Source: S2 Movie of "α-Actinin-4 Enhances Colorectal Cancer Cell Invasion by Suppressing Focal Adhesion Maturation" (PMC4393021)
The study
The authors compare two closely related actin-crosslinking proteins, α-actinin-1 (ACTN1) and α-actinin-4 (ACTN4), in human colorectal cancer cells. They alter the level of each protein and examine focal adhesions (the structures linking the cell's actin to the substrate), stress fibres and invasion.

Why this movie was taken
It is one of three matching movies, of cells expressing mCherry alone (control), ACTN1-mCherry or ACTN4-mCherry. This one is the ACTN1-mCherry condition. DLD-1 cells were co-transfected with GFP-vinculin, which marks focal adhesions, and re-plated on Matrigel-coated glass about 16 h before imaging by TIRF microscopy, which shows only the layer next to the glass. Only the GFP-vinculin signal is shown, in a single panel; the frames appear to have inverted contrast, with darker meaning more signal. One frame per minute; the printed clock is h:min and runs from 00:00 to 01:40. No scale bar is given.

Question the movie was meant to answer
In a cell expressing extra ACTN1, how do individual vinculin-marked adhesions change over time, and how long do they last?

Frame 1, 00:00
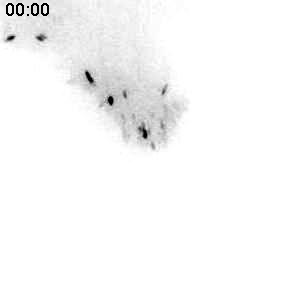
A DLD-1 colorectal cancer cell grips Matrigel-coated glass through focal adhesions, where clustered integrins bind matrix outside and connect through talin and vinculin to actin inside. In other cells, small adhesions form beneath advancing lamellipodia. Most turn over within minutes, while some enlarge and elongate as myosin II pulls on actin bundles and stretched talin exposes more vinculin-binding sites. α-Actinin crosslinks those bundles and binds vinculin and integrin tails, so extra ACTN1 could change how adhesions mature, bear load and come apart. GFP-vinculin reports these events as its recruitment and loss at each site; ACTN1 and actin are not shown.

At the start, this cell is already spread and polarised, with part of it tapering into a blunt protrusion that faces cell-free substrate. A few vinculin-rich plaques sit along one flank and just behind the tip, compact or elongated enough to suggest established, load-bearing adhesions. Weaker spots and short streaks around them run roughly along the protrusion's axis, probably following actin bundles; one still frame cannot tell whether they are assembling or dissolving. The diffuse signal is probably unbound cytoplasmic vinculin, outlining cell close to the glass. Whether this end is advancing or retracting, and how long each adhesion lasts, remains open.

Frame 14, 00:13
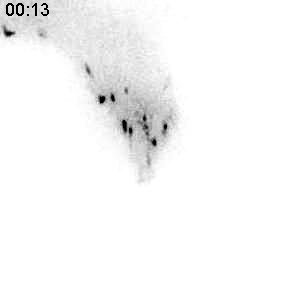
The protrusion is advancing, and the cell is rebuilding its grip as it goes. Several faint spots from the start proved to be assembling: one outboard of the flank plaque became a dense adhesion by about 00:09, and streaks behind the front condensed into compact plaques over a similar time. Talin-bound integrins there are probably coming under actomyosin pull and recruiting vinculin. From about 00:09 a narrow extension pushes past the old tip, carrying a faint vinculin streak but no dense plaque yet, so extension is outpacing adhesion maturation.

Older sites lose vinculin meanwhile. The large tip plaque broke into a chain of small spots within about six minutes, so its density did not predict stability. The elongated flank plaque lasted longer, shifting slightly toward the cell body and fading mostly after 00:11 as the nearby edge drew inward, which fits release under contraction. Turnover is therefore active despite extra ACTN1, but without the control its effect on lifetime cannot be judged.

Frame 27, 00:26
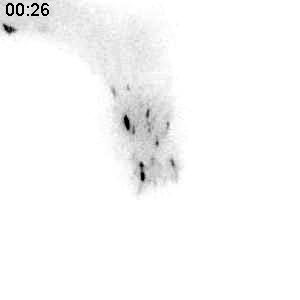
The front has now secured its new ground, so adhesion maturation is catching up with extension. A vinculin streak appears in the narrow tip by 00:15, beside the earlier faint streak rather than from it, and thickens within about five minutes into a dense adhesion that then resolves into two foci. The tip broadens from about 00:20, and a second, weaker streak assembles on its far side. Both lie along the protrusion's axis, probably where actomyosin pulls on actin bundles.

Behind the front, fates diverge. The dense outer flank adhesion assembled by 00:09 fades sharply between 00:15 and 00:17 and is gone by 00:20, while its inner neighbour dwindles to a streak. The flank draws inward meanwhile, fitting release under tension, though detachment could instead have let the edge recoil. Several plaques farther forward also weaken, yet one enlarges and elongates throughout, suggesting that lifetime depends on local load or regulation, not ACTN1 level alone.

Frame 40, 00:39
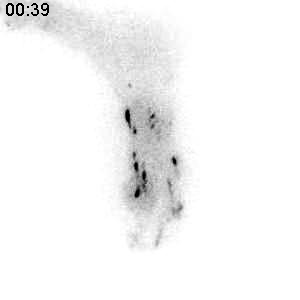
The front advances in steps, first consolidating its grip and then surging. Until about 00:33 it barely moves while vinculin builds behind it. A new row of adhesions grows beside the two-focus adhesion, from a spot at 00:28 to dense plaques by 00:35, and the weak streak on the far side condenses into a compact plaque. From about 00:35 the cell pushes out quickly, carrying only faint streaks and patches, so extension again outpaces maturation. Actin polymerisation probably drives this, with the anchored plaques resisting actin's rearward flow.

Lifetimes still differ. The enlarged plaque behind the front persists, lengthening and shifting slightly toward the cell body, probably under actomyosin pull. A small neighbour fades by 00:33, and a nearby streak breaks into spots. At the far end of the concave edge, a long-dense adhesion shrinks by 00:35 and is nearly gone by 00:39. Its release overlaps the surge, but the timing cannot show whether lost tension there helped the front advance.

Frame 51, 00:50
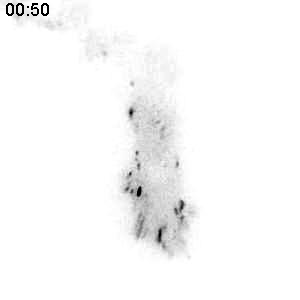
The cell is consolidating its surge, shifting its grip from older sites to the new front. The faint tip streak takes up vinculin quickly and is a dense adhesion by 00:43, while the patch on the far side of the front resolves into compact foci. Parallel streaks then build on the concave side, and by 00:50 small spots dot a bulge outboard of the dense plaque there. Forward advance is slow until about 00:48, when a faint extension passes the tip adhesion, fitting the earlier grip-then-extend pattern.

Behind the front, vinculin leaves gradually. The far-side plaque dwindles from about 00:41, the inner row fades, and the long-lived rear plaque loses its forward tail and shrinks. The row's foremost plaque stays dense, so neighbours of similar age diverge, probably through local differences in load. Diffuse signal in the neck drops after 00:46, perhaps because the membrane there lifts from the glass, though a focus or illumination shift could contribute and exaggerate the fading.

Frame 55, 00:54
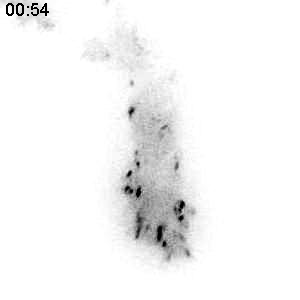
The cell is reinforcing its grip across the front while the edge creeps forward only slightly. Most of the small spots in the concave-side bulge strengthen into compact adhesions, chiefly after 00:52, and the parallel streaks ahead of them condense into one dominant streak. The focus just ahead of the tip adhesion becomes dense by 00:52, and the far-side foci thicken into a tight cluster. Talin stretched by actomyosin is probably recruiting vinculin at these sites. Faint new streaks mark the two leading points, likely the next footholds.

Diffuse signal also rises near the front, with haze beyond the cell edge, so a focus or illumination change may inflate some of this gain. Yet the foremost plaque of the inner row shrinks, and a small spot farther back fades, against that rise, which supports real vinculin loss there. This plaque, stable at 00:50, now appears to be starting disassembly beside younger, growing adhesions.

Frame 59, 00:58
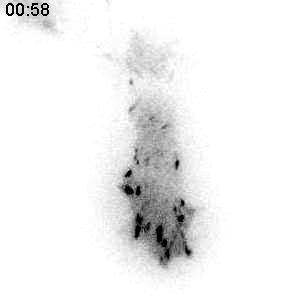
The two leading footholds mature with little further advance, so the front is still in its grip-building phase. Their faint streaks lengthen rearward by 00:55–00:56, then condense into dense adhesions by 00:57–00:58. The streaks converge toward the far-side cluster, probably following actin bundles that transmit myosin pull, though actin is not shown. The dominant concave-side streak also thickens, then splits into two foci at 00:58, while paired spots in the bulge consolidate into one plaque.

Some older sites release vinculin meanwhile. The long-lived rear plaque, which condensed from a faint streak by about 00:06, dwindles to a weak streak in four minutes, so it stayed dense for roughly 50 minutes but came apart quickly. The far-side cluster loses its inner foci but keeps its foremost one. Haze around the front still inflates the gains, but not these losses. A side lobe of diffuse signal at the cell's rear also shrinks away, fitting rear retraction or lifting. Yet a far-side flank streak well behind the front strengthens, so position alone does not set adhesion fate.

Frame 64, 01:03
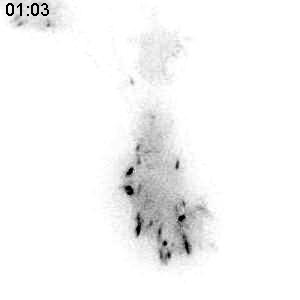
The cell is opening a new protrusion from its far side while the old tip loses its grip, so the front may be starting to turn. A thin extension pushes out beside the far-side cluster by 01:00 and widens by 01:02–01:03 into a faint sheet without dense plaques, probably driven by branched actin. The neighbouring leading foothold thickens rearward into a long adhesion, fitting vinculin recruitment along a tensed actin bundle. The original tip adhesion instead thins to a streak, mostly after 01:01, and the other leading foothold weakens and separates into two foci.

The foremost inner-row plaque nearly completes its disassembly, yet the two bulge plaques beside it stay dense. The overall signal is dimmer at 01:03, but their stability supports selective vinculin loss. Diffuse contact also recedes at the rear of the neck, fitting retraction or lifting. The concave-side streak's two foci rejoin by 01:01, so the split noted at 00:58 was not lasting breakup.

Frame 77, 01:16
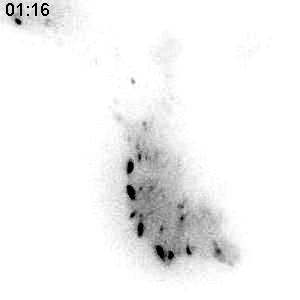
The cell is turning toward its far side, extending a new front there while keeping a firm hold on the opposite, concave flank. The faint far-side sheet pushes out into a point by 01:10 and fills in behind it, probably through actin polymerisation. A weak vinculin streak in the point condenses into a focus by 01:16, so this front is only starting to gain its own grip. The sheet advances as the old far-side plaque and flank streak lose most of their vinculin and the neighbouring long adhesion shortens.

The two bulge plaques instead enlarge and elongate, covering roughly one and a half to two times their earlier area, and have now lasted nearly 30 minutes. They probably bear more load as the cell pulls away from that flank, recruiting vinculin. The other leading foothold also rebuilds into two dense plaques by 01:10, so its weakening at 01:03 was temporary. The rear is unsettled: diffuse contact briefly bridges the gap behind the cell around 01:08, and a faint side lobe spreads there from about 01:09, then both thin again after 01:12. This fits a short-lived rear protrusion followed by retraction or lifting.

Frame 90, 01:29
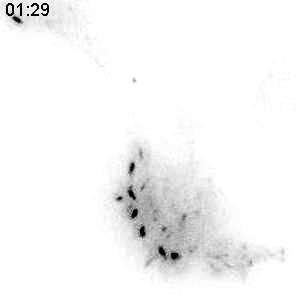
The cell keeps extending its far-side front, but has not yet secured it. The front lengthens into a thin, ragged, forked extension, probably through actin polymerisation. Its vinculin focus spreads into a hazy patch by 01:20 and then fades, so the grip that seemed to be starting at 01:16 did not mature. Small foci appear nearer its tips by 01:28, while the long adhesion at its base is nearly gone by 01:25. Behind this front, the far-side edge first loses close contact from about 01:18 to 01:24, leaving a crescent, then spreads back as diffuse signal by 01:28 without gaining plaques.

The concave flank remains the main anchor. Its two bulge plaques have lasted about 40 minutes and thin clearly only by 01:29, while the small plaque next to them grows dense by about 01:20 and persists. A new focus appears outside this row between 01:27 and 01:29, suggesting that this edge also probes outward. Diffuse contact in the neck largely disappears, fitting rear retraction or lifting. Long- and short-lived adhesions thus coexist in one ACTN1-expressing cell.

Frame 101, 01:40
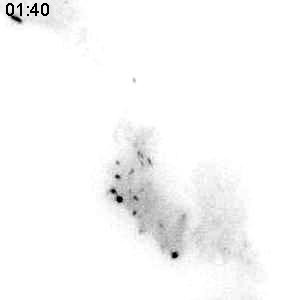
The cell has let go of most of its old anchors and is moving its grip outward on the concave flank. The focus seen outside the row at 01:29 becomes a dense plaque by about 01:31 and persists, and new foci join it along that edge from about 01:36, supporting the idea that this flank was probing outward. Vinculin meanwhile leaves the two bulge plaques by about 01:33 and 01:36, roughly 45 minutes after they first appeared, and their neighbours along the row shrink to spots. Toward the old tip, only one plaque stays dense as the nearby edge draws inward, fitting release under contraction. The signal dims overall, but the persistently dense outer plaque makes these losses selective.

The far-side extension's foci grow dense by about 01:31–01:33, then disappear by 01:36. From about 01:32 a new branch grows from it and passes out of the field, so this side was still extending as it lost those foci; the part left in view turns diffuse, probably retracting or lifting. At the rear of the flank, a faint sheet and short streaks appear after 01:38, probably renewed protrusion. With extra ACTN1, large plaques thus last from minutes to about 50 minutes, and one small focus, now isolated behind the cell, can be followed from the start; this cell alone cannot show whether ACTN1 shifts these lifetimes.

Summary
Focal adhesions link integrins on the matrix through talin and vinculin to contractile actin, so vinculin gain and loss tracks how this DLD-1 cell builds, loads and releases its grip. From 00:00 to about 00:58, the protrusion advanced in steps: the edge pushed out with faint streaks (from about 00:09 and again from 00:35), then plaques condensed behind it, probably under myosin pull. Older plaques shrank as younger ones formed.

From about 01:00 a sheet opened on the far side and drew out into a point, but its vinculin foci faded twice, by about 01:25 and by 01:36, even as a new branch grew out of the field from 01:32. The concave flank became the main anchor, with large plaques at 01:16. Most of these released by about 01:36–01:40, while new plaques assembled farther out and one old-tip plaque stayed dense. The neck lost most of its diffuse vinculin signal, fitting retraction or lifting from the glass.

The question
Partly answered. Adhesions appeared as faint spots or streaks, condensed within about 2–10 minutes, then shrank, split, shifted slightly or released. Most tracked spots lasted only minutes, with a median of roughly 8–10 minutes. The two bulge plaques lasted about 45 minutes, from spots at 00:48 to loss by about 01:36. The enlarged plaque behind the early front was dense for about 50 minutes, from 00:06 until it dwindled by 00:58. The last old-tip plaque had lasted nearly 50 minutes and was still dense at the end. Adhesions present at the start or end have incomplete lifetimes, and dimming and haze blur endpoints. Tracked the same way, the matching mCherry-only and ACTN4 cells give similar medians, about 8–10 and 7–13 minutes. Contrast differs between the movies and each is one cell, so this neither shows nor excludes an effect of ACTN1.

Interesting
1. A small, weak focus is traceable from 00:00 to 01:40 and outlasts every large plaque. It slid slowly toward the cell body for the first hour, then stayed nearly still, and was isolated from diffuse signal by about 01:16. It could have been dragged by tension while attached, then left as an adhesion on a retraction fibre or a remnant on the matrix. Persistence is fairly certain, its nature is not. Membrane and integrin labels with photobleaching recovery would show whether it is still connected and exchanging vinculin.

2. Extension and grip-building alternate. Adhesion maturation might permit the next surge by resisting actin's rearward flow. The alternation is moderately clear, causation is a guess. Imaging actin flow with vinculin during acute ROCK or Arp2/3 inhibition would test it.

3. A new plaque at the opposite end of the neck assembles from about 01:04, after the neck lost close contact, and roughly doubles in length by 01:28. Tension across a lifted neck could be loading it, although it might belong to a neighbouring cell. Confidence is low. A membrane label would settle ownership, and laser-cutting the neck while measuring traction would test tension.

